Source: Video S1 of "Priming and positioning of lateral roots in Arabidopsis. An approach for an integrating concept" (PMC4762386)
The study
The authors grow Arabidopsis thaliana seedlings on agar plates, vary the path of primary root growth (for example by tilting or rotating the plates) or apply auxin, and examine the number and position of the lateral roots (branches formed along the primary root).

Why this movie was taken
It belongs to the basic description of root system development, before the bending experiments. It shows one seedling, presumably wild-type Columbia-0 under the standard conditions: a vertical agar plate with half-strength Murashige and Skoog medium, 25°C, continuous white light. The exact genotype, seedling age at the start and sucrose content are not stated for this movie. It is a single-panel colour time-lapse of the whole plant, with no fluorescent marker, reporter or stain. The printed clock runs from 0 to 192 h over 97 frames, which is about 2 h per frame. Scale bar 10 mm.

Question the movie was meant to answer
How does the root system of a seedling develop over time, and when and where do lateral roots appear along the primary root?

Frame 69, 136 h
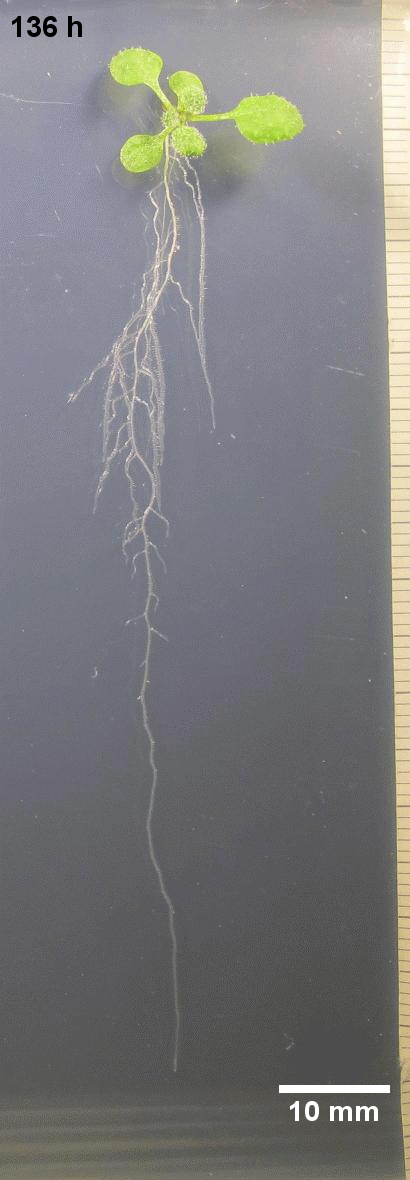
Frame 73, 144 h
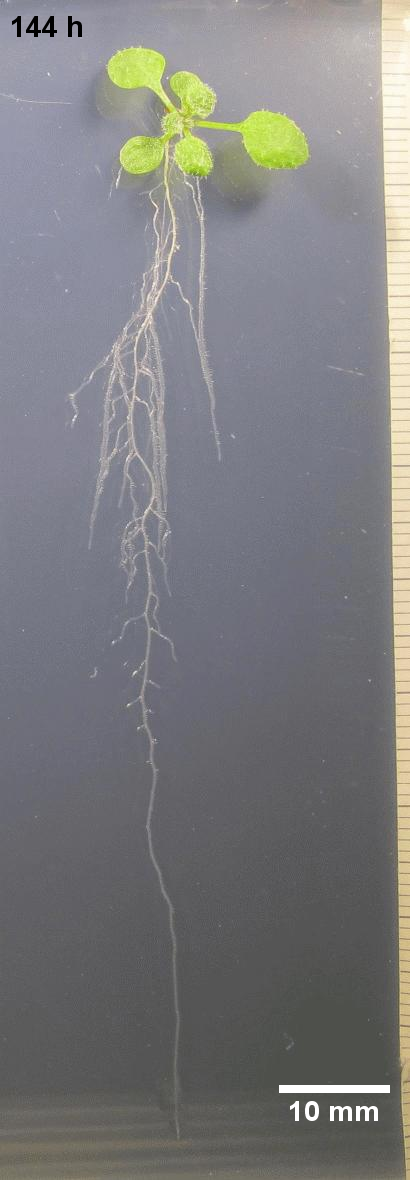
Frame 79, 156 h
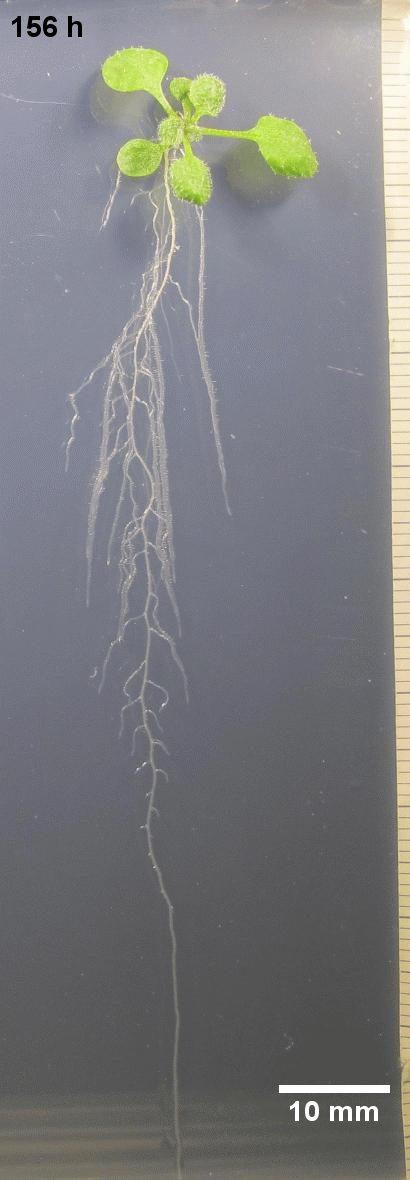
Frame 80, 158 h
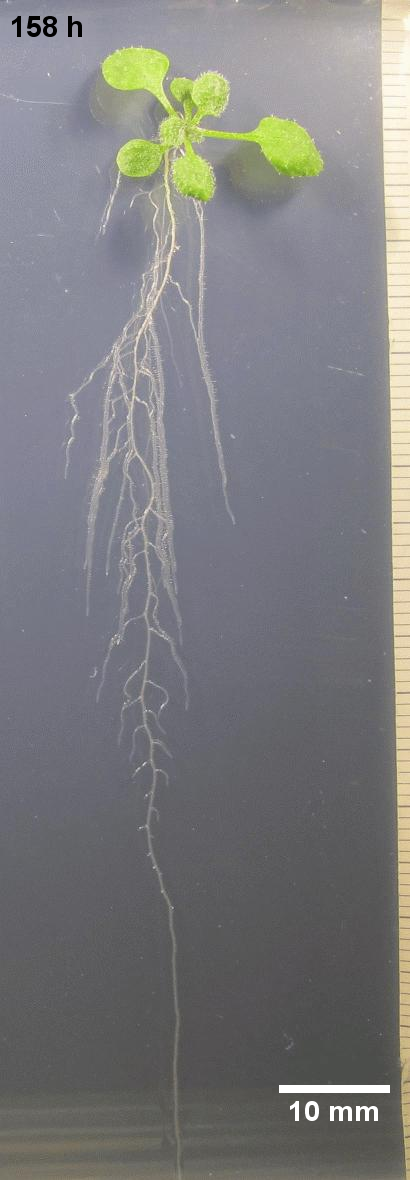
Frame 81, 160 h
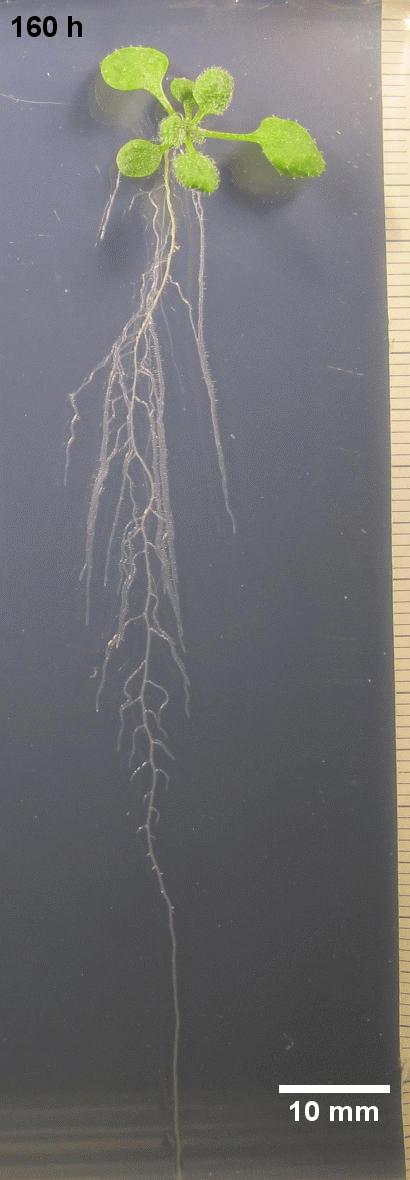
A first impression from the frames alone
Laterals are spaced more closely than a slow priming rhythm would predict. Seen: successive laterals lie about 1.5 mm apart in tissue laid down at about 0.65-0.75 mm/h, so the tip leaves roughly one future lateral per 2 to 2.3 h of growth, or one per 4 to 4.6 h on each side. Known: reported auxin-response oscillations near the Arabidopsis root tip have periods of several hours, often about 4-6 h. Inference: one pulse may prime more than one site, the two flanks may be primed out of phase, the rhythm may be faster at 25°C and continuous light, or spacing may be set later by competition. Spatial spacing avoids the 2 h sampling limit, but local tip speed must be known.

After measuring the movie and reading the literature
Side roots every 2.3 hours of tip growth
In this one seedling, 26 of 27 successive side-root gaps in the younger half of the main root were laid down less than 3.7 hours apart (mean 2.3 hours), quicker than a 4-6 hour rhythm giving one side root per beat, although each side of the root taken alone averages 4.5-4.9 hours.

The test that would settle this, matching priming pulses to laterals on each flank, cannot be run: the movie carries no reporter, there is one plant, and there is no second movie. What can be settled is the spacing.

The first reader saw young laterals about 1.5 mm apart on a root growing 0.65-0.75 mm/h. That holds. Tracing the primary root gives a tip speed rising from 0.39 mm/h to about 0.70 mm/h. Between 43 and 86 mm there are 28 laterals, 1.55 mm apart, one per 2.3 h of growth. Of 27 intervals, 26 are below 3.7 h. The projections are real organs: they elongate, and they appear 44-55 h after their tissue was laid down. An automatic count recovered all 27 manual calls tested, with two extra peaks.

So one lateral per pulse of a 4-6 h rhythm does not fit this root. But the flanks taken separately run at 4.45 and 4.85 h, and a cycle of that length yielding one lateral on each side would fit. Left and right laterals are interleaved more evenly than two independent flanks would be (p = 0.001). Their alternation, 26 of 27, is however no more than two regular independent flanks would often give (p = 0.14). Bends might also order them; that link vanished with coarser smoothing.

The paper holds most of the point. It reports 1.6 mm and 3.7 h, contrasts this with about 6 h, and concludes that the period depends on conditions. Its reporter figures match persistent spots to laterals but do not plot pulse timing. This root has the paper's spacing at 15.1 instead of 10.8 mm per day, so its interval is shorter.

Does distance, then, set the pattern? Along the root, spacing is 1.61, 1.63 and 1.49 mm while speed rises and the interval falls from 3.6 to 2.15 h. Constant spacing wins by 9.9 log units over 9-86 mm, but by only 1.8 when the oldest, hair-matted 10 mm are dropped, and the interval ratio is then 1.19 with a range including 1. I therefore keep it as a possibility. Roots inside agar, slower and denser, also speak against a strict rule.

Growth-coupled priming against a fixed-period clock is already argued in print. Seen: spacing, speed, order. Untested: priming, period, cause. Age and growth speed rise together here, so only changing speed at one age, with pDR5:LUC on each flank, would separate them.

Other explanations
(1) A timed rhythm whose period is shorter in these conditions or at this age: about 0.25. For: the paper argues that period depends on conditions and gives 8-9 LRPs per day at day 10, about 2.7-3 h. The 19-32 against 62-86 mm comparison does not exclude a constant interval. Against: spacing would match the paper by coincidence. Age, shoot size and speed rise together, so it cannot be excluded.
(2) A cycle of about 4.5 h that gives one left and one right lateral in antiphase: about 0.2, and compatible with the best explanation. For: per-flank intervals 4.45-4.85 h; left laterals fall at mean phase 0.56 (SD 0.11) of the right-hand gaps, and independent flanks are rejected on evenness (p = 0.001). Against: alternation count alone does not reject independent flanks (p = 0.14); simultaneous bilateral pulses would give close pairs, which are not seen. Coupling may equally come from bending or spacing inhibition.
(3) Small bends set side and exact position: about 0.05 as the cause of rate. For: 28 of 32 laterals on the convex side at fine smoothing, 23 of 32 at medium. Against: 16 of 32 at coarse smoothing, and an emerging lateral may kink the trace. The paper shows rate does not follow bend frequency.
(4) Counting, scale or clock artefact: about 0.05.

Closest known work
NEAREST OPENED: PMC4762386 (source). Same spacing and same argument that the interval is shorter than 6 h. Left as new: only the shorter interval in one faster root and its per-flank split.
PMC13421895 (ten Tusscher 2026; passages read): model period about 4.2 h, stated to be in the reported range; cites Khandal et al. 2025 for growth-based priming, not a clock with growth-independent period, reproducing brassinosteroid-mutant branching. Same type of argument; mutants and models rather than one wild-type root.
PMC12037908 (Khandal 2025): tried, not available.
PMC9793420 (passages): priming from growth and auxin reflux; no spacing from a movie.
PMC13613216 (opened) and PMC4762393 (opened): commentaries; the second notes that distance between laterals is not fixed.
PMC9161171 (passages): root-clock review; periodicity responds to outside signals.
PMC2976612 (Moreno-Risueno 2010): tried, not available; ~6 h is taken from the source paper. Kircher and Schopfer 2018 and 2023 not read.

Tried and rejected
Fixed spacing as a headline claim: withdrawn, because the preference shrinks from 9.9 to 1.8 log units without 9-19 mm and the 19-32 against 62-86 mm interval ratio is 1.19 (0.90-1.49). Alternation as proof of coupled flanks: rejected (p = 0.14 against independent flanks). Curvature link: depends on smoothing. Hair clumps: a false early 'emergence' at 37.5 mm (9 h lag) and an early one at 13.3 mm (27 h), so emergence times above 40 mm were not used. Priming site offset of 2 mm: little change. Scale error: about 2%. Two guessed article ids gave nothing.

